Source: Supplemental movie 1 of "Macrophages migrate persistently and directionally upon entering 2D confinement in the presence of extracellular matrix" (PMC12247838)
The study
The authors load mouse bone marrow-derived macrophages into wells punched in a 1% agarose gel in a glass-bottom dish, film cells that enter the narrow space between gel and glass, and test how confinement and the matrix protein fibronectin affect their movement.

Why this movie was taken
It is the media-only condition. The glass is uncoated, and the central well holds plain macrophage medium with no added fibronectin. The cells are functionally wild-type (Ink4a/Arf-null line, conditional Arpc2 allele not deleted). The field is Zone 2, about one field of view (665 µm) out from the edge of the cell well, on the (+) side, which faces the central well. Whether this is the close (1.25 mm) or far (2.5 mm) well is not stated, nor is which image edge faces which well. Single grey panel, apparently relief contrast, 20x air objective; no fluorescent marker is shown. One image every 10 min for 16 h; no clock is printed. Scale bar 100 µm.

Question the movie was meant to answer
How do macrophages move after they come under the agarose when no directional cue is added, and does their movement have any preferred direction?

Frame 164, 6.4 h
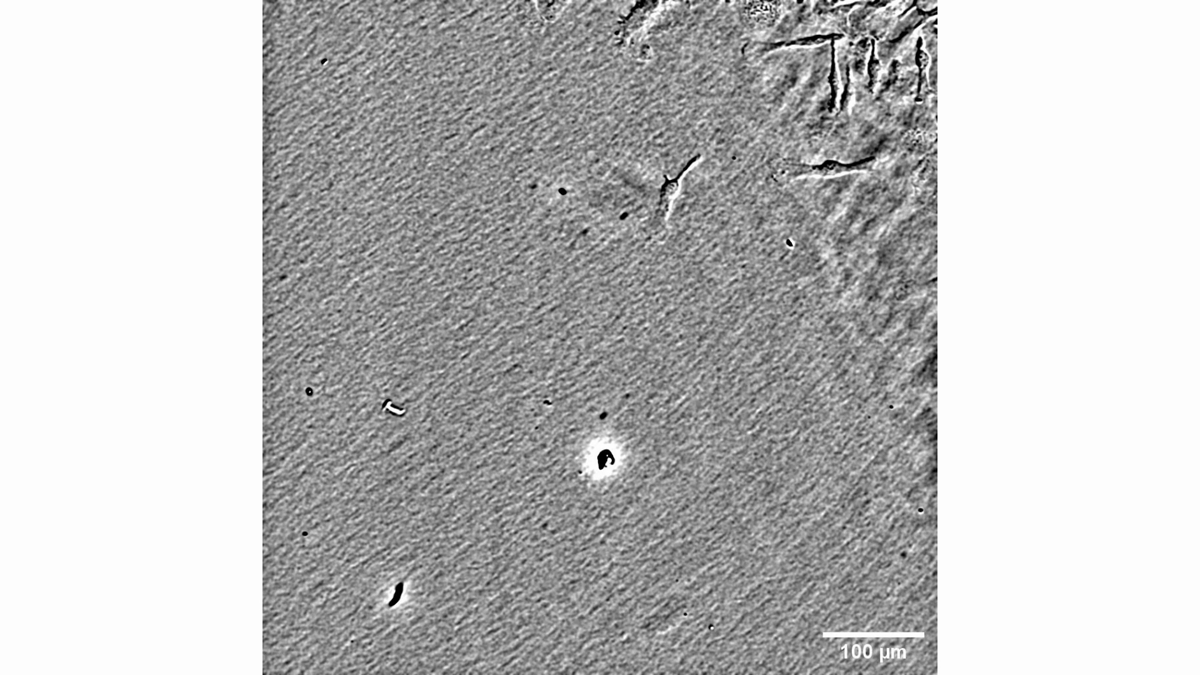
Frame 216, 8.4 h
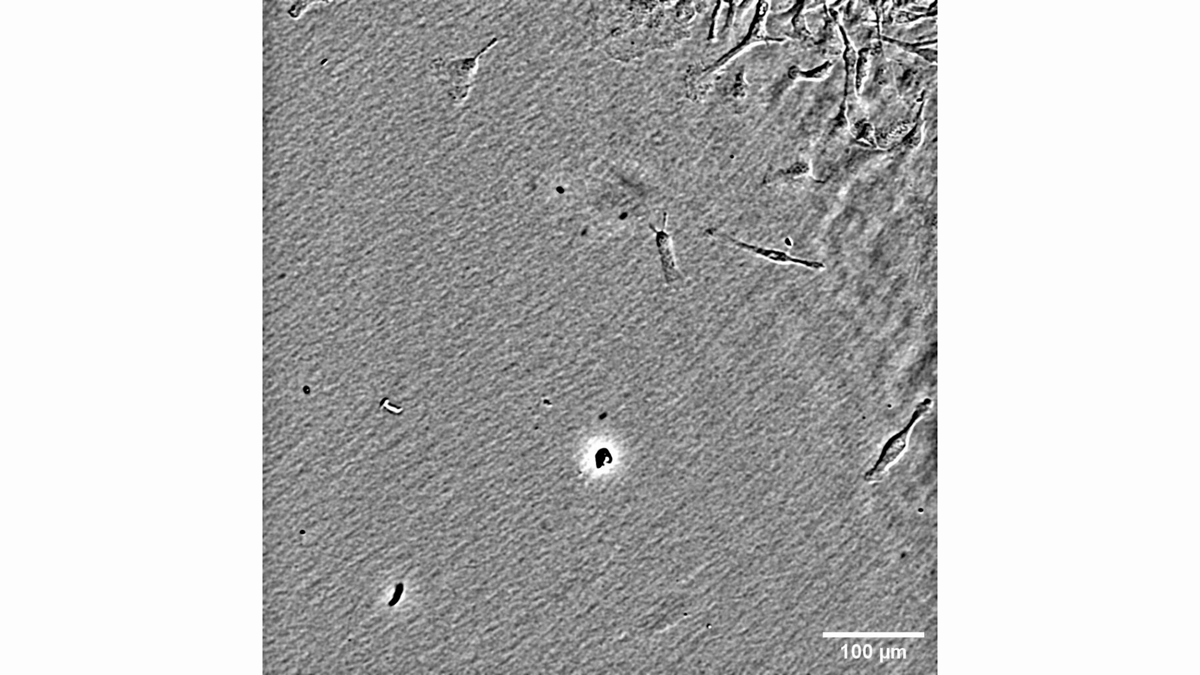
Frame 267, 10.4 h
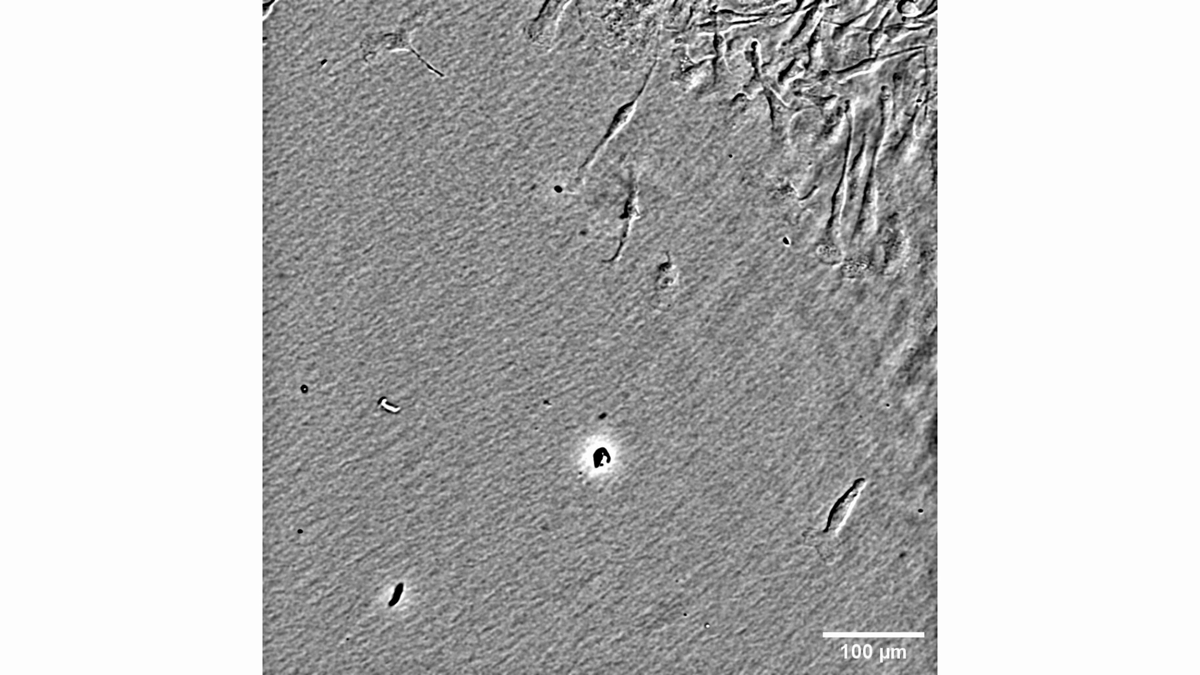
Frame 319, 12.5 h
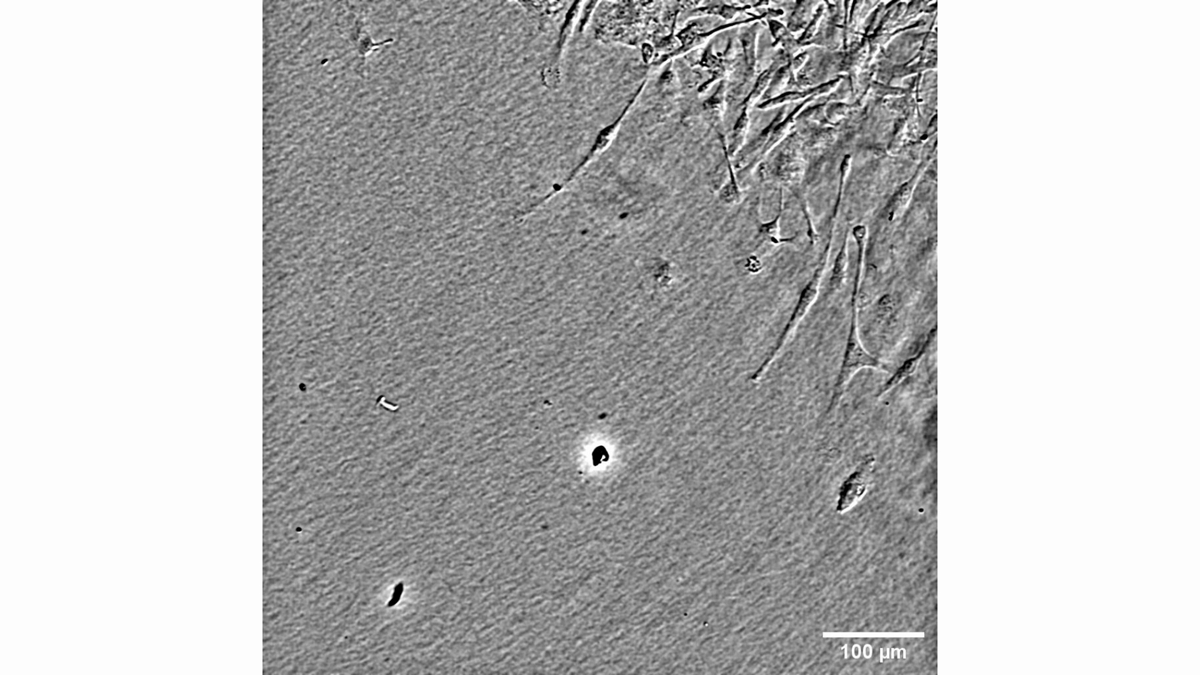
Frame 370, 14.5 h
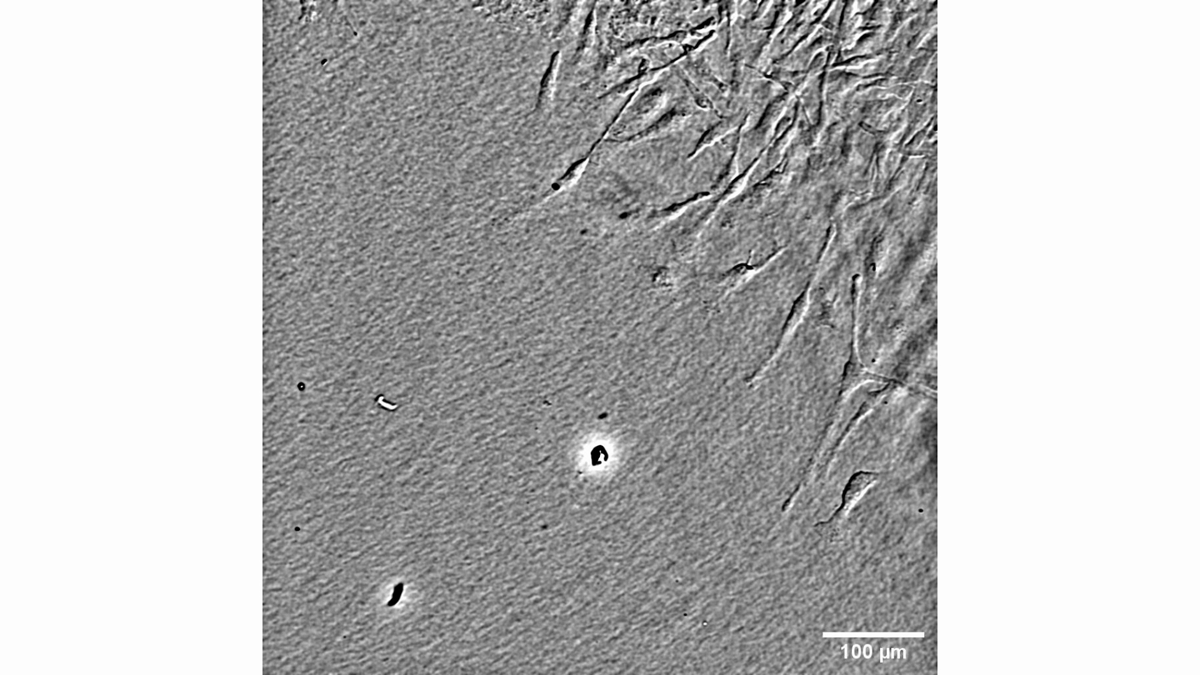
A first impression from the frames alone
The leader collapses as the glider arrives, and the glider then turns and goes home. Seen: at 8.4-8.7 h the leader is still elongated with a squared front, and the glider's tip is roughly 50 µm away. By 9.1 h the glider's tip lies close to the leader's thin rear arm, and the leader has shortened into a compact granular body. At 9.6 h the glider passes within about 50 µm of it. By 10.0-10.4 h the glider has turned nearly at right angles, and by 11.4-11.9 h it has crawled back to the crowd. The notes link the turn to the granular patch, but a neighbouring cell sits at the same place. Established: contact can repolarise or disperse macrophages in other settings. Inference: one encounter may have changed both cells, with the leader losing polarity and the glider reversing. It could also be coincidence, because the leader was already slowing before 8.4 h.

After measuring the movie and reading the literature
Two macrophages meet, then one shrinks, one turns
In one filmed meeting, a macrophage crawled up to another whose front had already stalled and whose body was already shortening, and turned back only 40 minutes or more later, elsewhere; with just one meeting, nothing shows that contact changed either cell.

The test this finding most needs, outcomes of many contacts scored against no contact, was not done: this is one encounter. What follows concerns that pair and a few comparison cells picked by eye. The meeting is real, but its order does not fit the story that contact changed both cells.

The leader's front stopped advancing by 8.33-8.5 h. At 8.67 h the cell had shortened from about 66 to 50 um, while the glider's visible tip was still 20-23 um from its rear arm. Touch or overlap is visible only at 8.83-9.17 h. The leader partly re-extended, then lost its rear arms and stayed as a granular body to the end of the film.

It had done similar things alone. At 5.2-5.7 h it shortened from about 114 to 63 um, branched and turned, nearest visible neighbour about 85 um or more away; near 7.3 h it was compact again. Two of two other free cells examined here turned or reversed without visible contact, and one isolated cell in media-2 shortened and branched. Lone cells therefore can do this; how often is not established.

The glider did not recoil. It kept its line for 30-40 minutes, reached a particle by the granular patch at 9.5 h, split its front, lay north-south by 10.2 h, and rejoined the crowd by 11.8 h. Three of three cells seen arriving at this patch changed direction there, including a third cell at 15 h, about 50 um from the leader's remnant. Against a general particle effect, two of two cells at other particles did not turn, and two cells turned away from any patch. A place effect is thus only a plausible guess.

Evidence against my reading remains. The lasting arrest overlaps contact, and earlier shortenings were reversible. Automated shortening was more frequent near neighbours in both movies counted (media-5 22/525 v 3/226; media-3 9/118 v 3/78), although outlines were often broken or merged. Turning in media-5 was similar near and far (56/138 v 8/21). A contact effect on the leader alone is not excluded.

The source paper gives only a caveat that contacts can alter migration; Figures 1-3 and Supplementary Figures 1-4 do not show this pair. Stall, compaction and re-polarisation of single cells is described on microlanes; hemocyte contact inhibition is synchronous and takes minutes. Nothing new is established.

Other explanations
A. Mutual contact response (both cells changed), ~7%. For: overlap at 8.83-9.17 h, then lasting arrest. Against: leader stalled first; glider turned ~40-60 min later elsewhere. Single event.
B. Contact changed only the leader, making a pause permanent, ~13%. For: timing of final rear-arm loss, no recovery; near excess in automated shortening. Against: stall and first shortening came before visible contact.
C. Something about the granular patch or its particle turned the glider, ~45% for the turn alone (can be true together with independence). For: 3 of 3 cells seen arriving at this patch changed direction there: leader at its edge at ~6 h, glider at ~9.7-10.2 h, and a third cell that reached the same particle at 14.8-15.0 h, compacted and lay north-south by 15.5-15.8 h, ~50 um from the leader's remnant. Against: chosen after seeing them; 2 of 2 cells at other particles did not turn: the glider passed one at (525,242) within ~15 px, and a long cell crossed one at (295,188), its tip resting there at ~10.5-11 h, and kept its line. Two cells turned away from any patch. No patch-free control rate.
D. Imaging artefact, <5%: nearby debris stays sharp and in place.
E. Death of the leader as cause of lasting arrest, ~10%: granular and static, but a process extends at 9.83 h; no viability label.

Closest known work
Nearest opened: PMC7153896 (passages): single cells on microlanes depolarise when the front is stopped, compact as the trailing edge keeps moving, then re-polarise, ~100 min on average, with no other cell. Same: stalled front, rear catching up, re-polarisation, similar timescale. Differs: lane ends, not macrophages under agarose, and our leader did not re-polarise by 16 h.
PMC4398973 (opened, passages): contact inhibition in Drosophila hemocytes; partners retract lamellae together within minutes and separate. Same: macrophage-like cells touching. Differs: no synchronous retraction here, though 10-min images could miss it.
PMC3773336 (abstract only): collision assay; names macrophage dispersion as a contact-inhibition process.
PMC7265309 (abstract only): retraction of competing protrusions in dendritic cells.
PMC12247838 (source, passages): caveat only.
Left as new: nothing established; one lasting arrest that overlaps a touch remains unexplained.

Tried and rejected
(a) Texture segmentation of the leader failed: it dropped out or picked up passing cells.
(b) Automated base rates. Version 1 used wrong pixel scales (about 7-8% off) and was replaced; it too gave more shortening near than far (media-5 30/419 v 3/268; media-3 22/103 v 1/103) and more turns near in media-3 (8/63 v 1/76), about equal in media-5 (44/139 v 11/39). Version 2, shortening >35% within six images: media-5 22/525 near v 3/226 far; media-3 9/118 v 3/78; turns >90 degrees media-5 56/138 v 8/21, media-3 1/37 v 0/51. All of these lean toward, or do not oppose, a neighbour effect on shortening. They are not accepted as evidence because event pictures show broken, merged or edge-cut outlines, counts come from overlapping windows of few tracks (10-16 far), and media-5 was kept every second frame.
(c) Automatic kymograph end points, used only for the plateau.
(d) A general 'particles turn cells' rule: 2 of 2 cells at other particles kept their line, so narrowed to this patch and lowered from ~60% to ~45%.
Not tested: hand-scored contact outcomes; movies media-4 and 6-9; anything needing a membrane label or faster imaging.

